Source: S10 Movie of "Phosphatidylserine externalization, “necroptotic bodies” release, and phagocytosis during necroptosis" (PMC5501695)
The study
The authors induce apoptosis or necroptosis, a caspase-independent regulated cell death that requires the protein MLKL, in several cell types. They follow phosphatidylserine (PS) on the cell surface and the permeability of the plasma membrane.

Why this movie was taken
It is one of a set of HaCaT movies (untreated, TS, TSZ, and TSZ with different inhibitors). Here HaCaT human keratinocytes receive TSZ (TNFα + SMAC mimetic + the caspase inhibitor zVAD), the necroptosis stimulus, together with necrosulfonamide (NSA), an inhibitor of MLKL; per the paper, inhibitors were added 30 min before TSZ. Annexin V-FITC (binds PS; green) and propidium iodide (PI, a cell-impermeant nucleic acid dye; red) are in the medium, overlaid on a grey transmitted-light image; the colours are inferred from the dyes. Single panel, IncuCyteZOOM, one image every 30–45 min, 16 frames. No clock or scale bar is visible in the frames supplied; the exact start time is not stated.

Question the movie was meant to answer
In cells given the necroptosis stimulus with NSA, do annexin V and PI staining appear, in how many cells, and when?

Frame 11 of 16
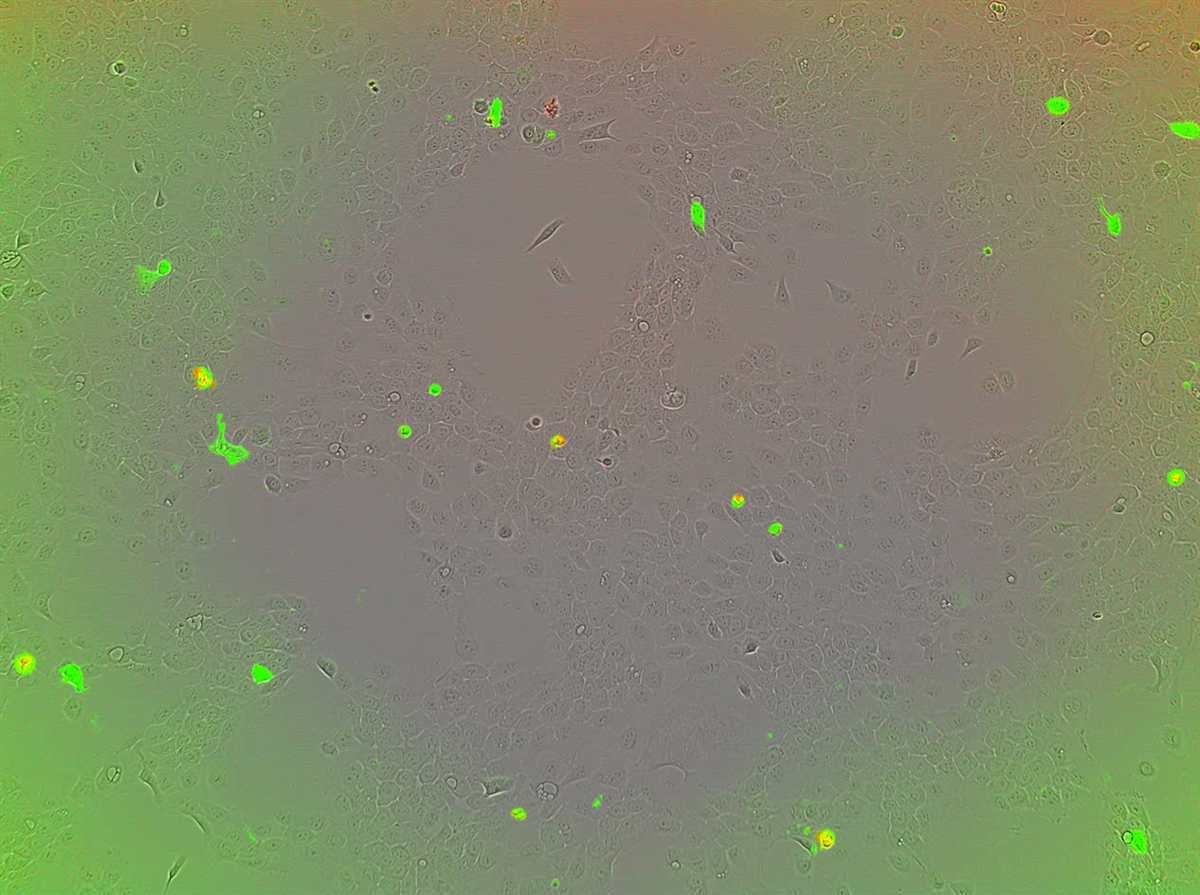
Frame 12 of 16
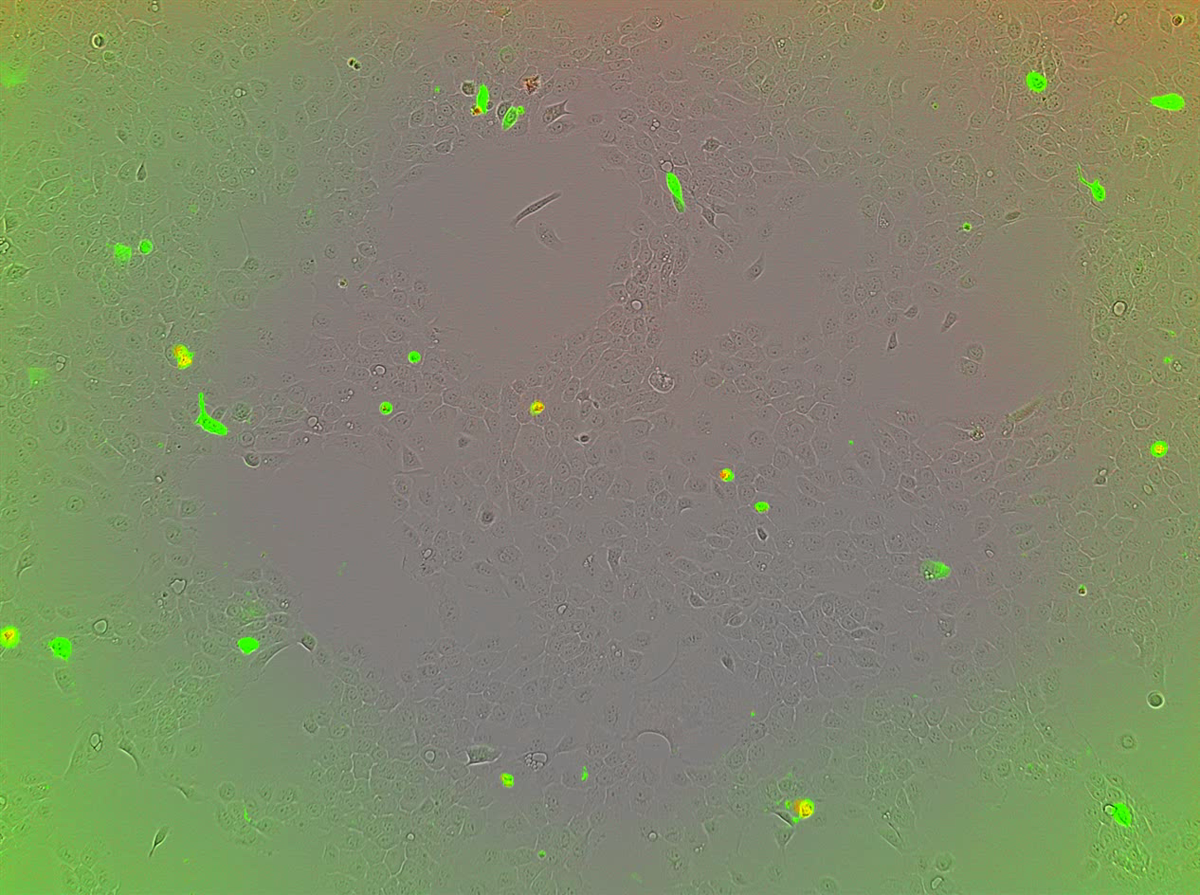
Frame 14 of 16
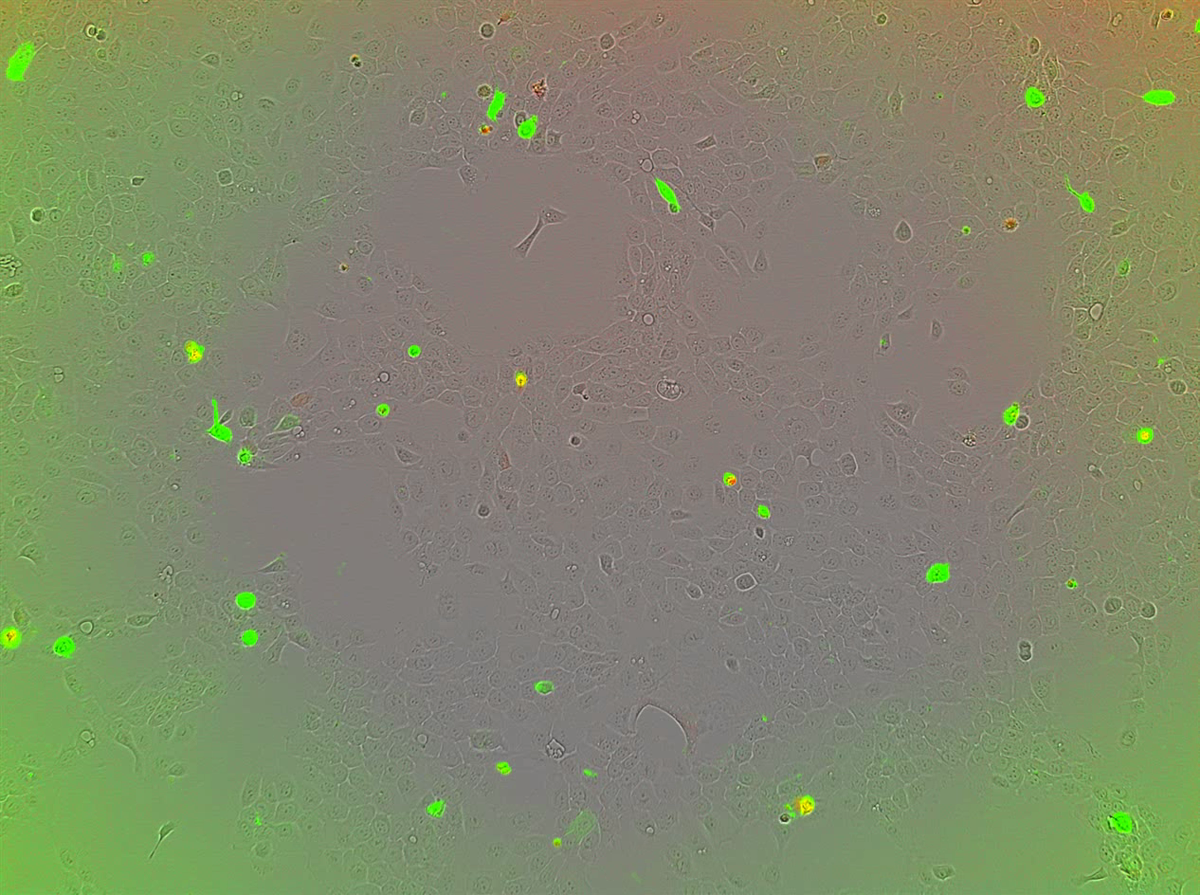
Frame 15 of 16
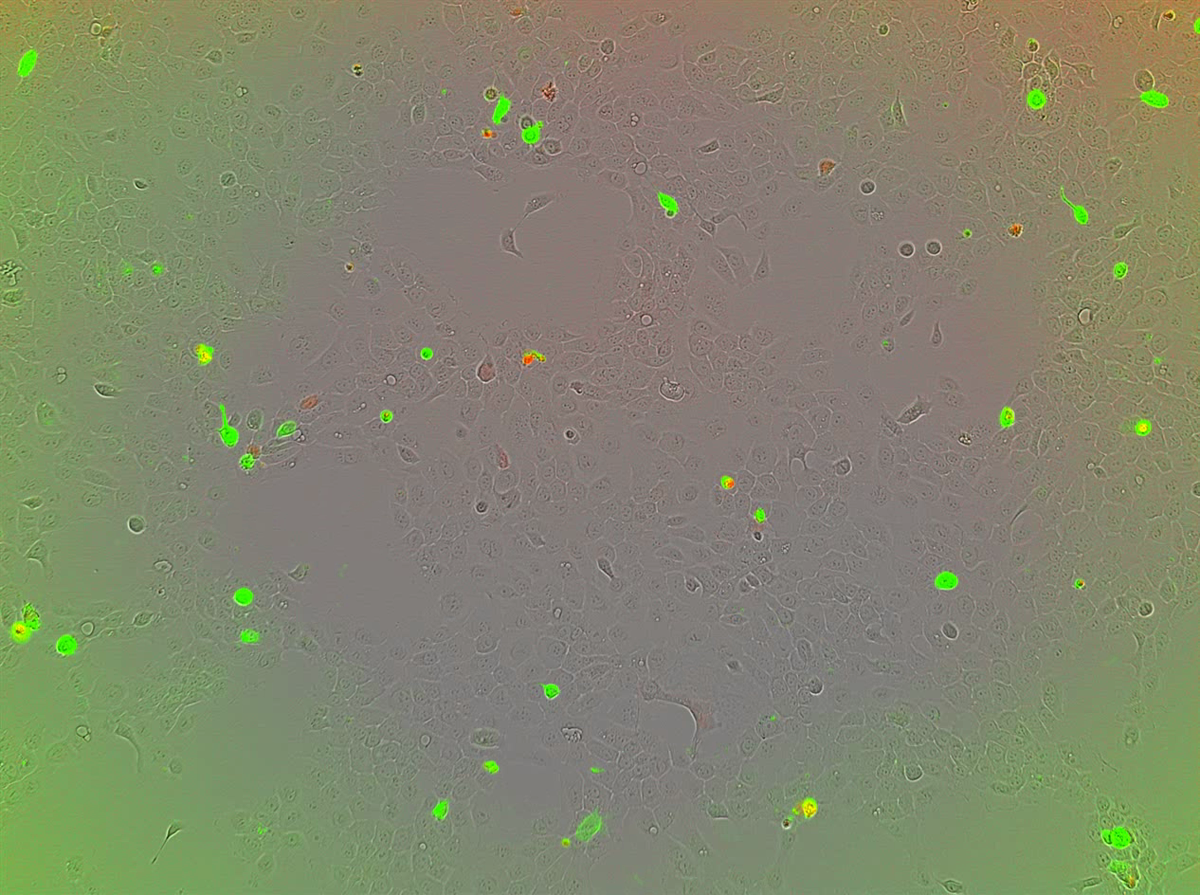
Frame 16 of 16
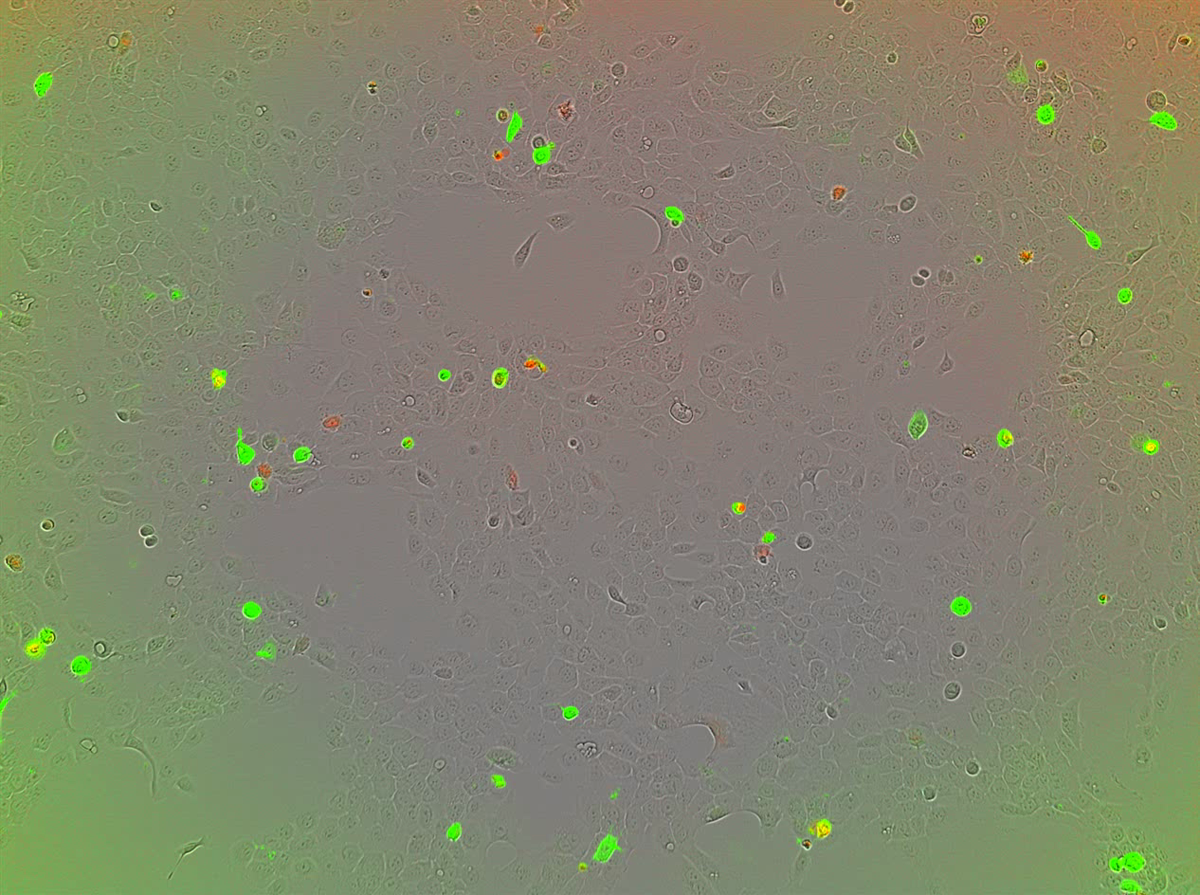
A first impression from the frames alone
A late class of keratinocytes takes up PI with little or no annexin V, some while still flat. Frames: PI without strong annexin V is rare early (debris-like bodies). From frame 13 it appears in several separate cells and deepens gradually over two or three intervals, and the tint seems to cover much of the cell body as well as the nucleus. Established: a ruptured membrane should let annexin V reach inner-leaflet PS, so a leaky cell with little annexin V is unexpected. Inference: small lesions may pass PI (under 1 kDa) but not annexin V (about 36 kDa), as with partly blocked MLKL pores. Alternatively, PS-rich membrane was already lost, or another lytic death is starting as NSA, a covalent drug, is used up. The tint is weak, and the same class was not compared in detail with untreated cells.

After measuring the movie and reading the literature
Some dying skin cells leak before annexin staining
A handful of dying skin cells let a small DNA dye in before they show the usual surface death stain, but this also happens without the drug under test and was seen most in the one well with RIPK1 blocked, so it is not evidence of a half-blocked necroptosis pore.

The decisive tests come first: raw channels, dextrans of graded size, MLKL-knockout HaCaT and replicate wells were not available, so what follows describes a display overlay from one well per condition, and mechanism stays untested.

HaCaT keratinocytes given the necroptosis stimulus TSZ usually expose phosphatidylserine first and leak later, which is the source paper's message. The first reader saw a few late cells in the NSA well that took up PI with little annexin V.

The cells are there, but few. Of five measured, two stay at the green expected of the red overlay itself (PI 68 with green 17; PI 33 with green 7), one has some green, one rises in both colours, and one is faintly red without green at frame 15 and wears a bright annexin V ring at frame 16. Some "annexin-negative" cells may therefore be cells in which annexin V comes second.

The specific link to NSA is not supported. With one tracking code, low-annexin PI onsets were 3 of 51 with NSA, 3 of 41 untreated, 1 of 81 with gsk872, 2 of 318 with TSZ, and 13 of 37 with nec1s. Seven of the 13 nec1s tracks later became annexin-bright, and an untreated cell was red at frames 9-10 and bright green from frame 11. RIPK1 lies upstream of MLKL, and Fig 1I shows residual phospho-MLKL with NSA and gsk872 but none visible with nec1s: a half-blocked MLKL pore predicts another ranking.

Several results cut the other way. Only one of three untreated tracks is a clear PI-first cell, one NSA track is debris-sized, some nec1s tracks began as small bodies, and the tracker missed the NSA cell that turned bright. With the loosest threshold NSA rises to 7 of 51 against 3 of 41 untreated, and NSA exceeds TSZ as a share (p=0.02). The nec1s excess over untreated (p=0.004) may reflect that treatment or that well, so "spontaneous" is not shown. Weak green is hidden in the field centre.

The best reading is a sporadic necrosis-like death in which PI becomes visible before annexin V; that MLKL is dispensable, and that lesions sieve the two probes by size, is inference.

The paper does not describe this order in the passages read. Fig 1G plots the two object counts separately; S1B Fig shows an annexin-low, PI-positive quadrant up to 52% in L929 under TSZ. The nearest opened paper, on delta-toxin, already reports annexin V-negative, PI-positive cells as necrosis. What is left is a single-cell order in a few keratinocytes, useful as a caution when objects are counted per colour.

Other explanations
1. Partly blocked MLKL pores under NSA (first reader): against, the class is commonest with RIPK1 blocked upstream (13/37) and rare with gsk872 (1/81), while Fig 1I shows residual pMLKL with NSA and gsk872 but none visible with nec1s. Not excluded for the 2-4 NSA cells taken alone, where a small NSA-specific part would be invisible. About 8%.
2. NSA used up, late necroptosis: against, TSZ cells turn A5 first and the class exists without NSA. About 5%.
3. Display floor hides weak A5: for, centre green is clipped; against, low-A5 cells also lie on green background in nec1s (1108,124 and 229,777), though the first is a rounded body. About 15%.
4. PS-rich membrane already lost: against, several cells were intact and later A5-bright; plausible for debris tracks. About 4%.
5. Autofluorescence or background of thick cells: against, red rises progressively and many thick cells stay colourless. About 4%; no no-dye control.
6. A death specific to TSZ+nec1s or to that well: supported by its excess, not excluded.

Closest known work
PMC4726729 (opened), nearest: Clostridium delta-toxin makes annexin V-negative, PI-positive A549 cells, read as necrosis. Same: the class. Differs: toxin lesions, population flow cytometry, no later annexin V in single cells.
PMC12111745 (not opened; listing only): defines necrosis as annexin V-negative/PI-positive.
PMC8167089 (opened): ferroptosis through nanopores of a few nm, delayed by osmoprotectants. Differs: no annexin V order in passages read.
PMC6373262 (opened): real-time annexin V assay; digitonin used for immediate complete PS exposure by primary necrosis, unlike the lag here.
PMC5501695, source: the opposite order in necroptosis.
Left as new: only the single-cell order PI then A5 in a few HaCaT cells.

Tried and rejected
Counting single- and double-positive objects: a fixed green threshold mislabels old red debris because the red overlay carries some green; replaced by ratio and onset tracks. A check returned nothing and a check failed on a missing module; not used. Drifted gallery windows (264,433; 760,535; 1194,25) and the debris row 547,91 not used as evidence. Searches in checks gave no direct match for PI-before-annexin V order; checks none on residual death under necroptosis inhibitors.

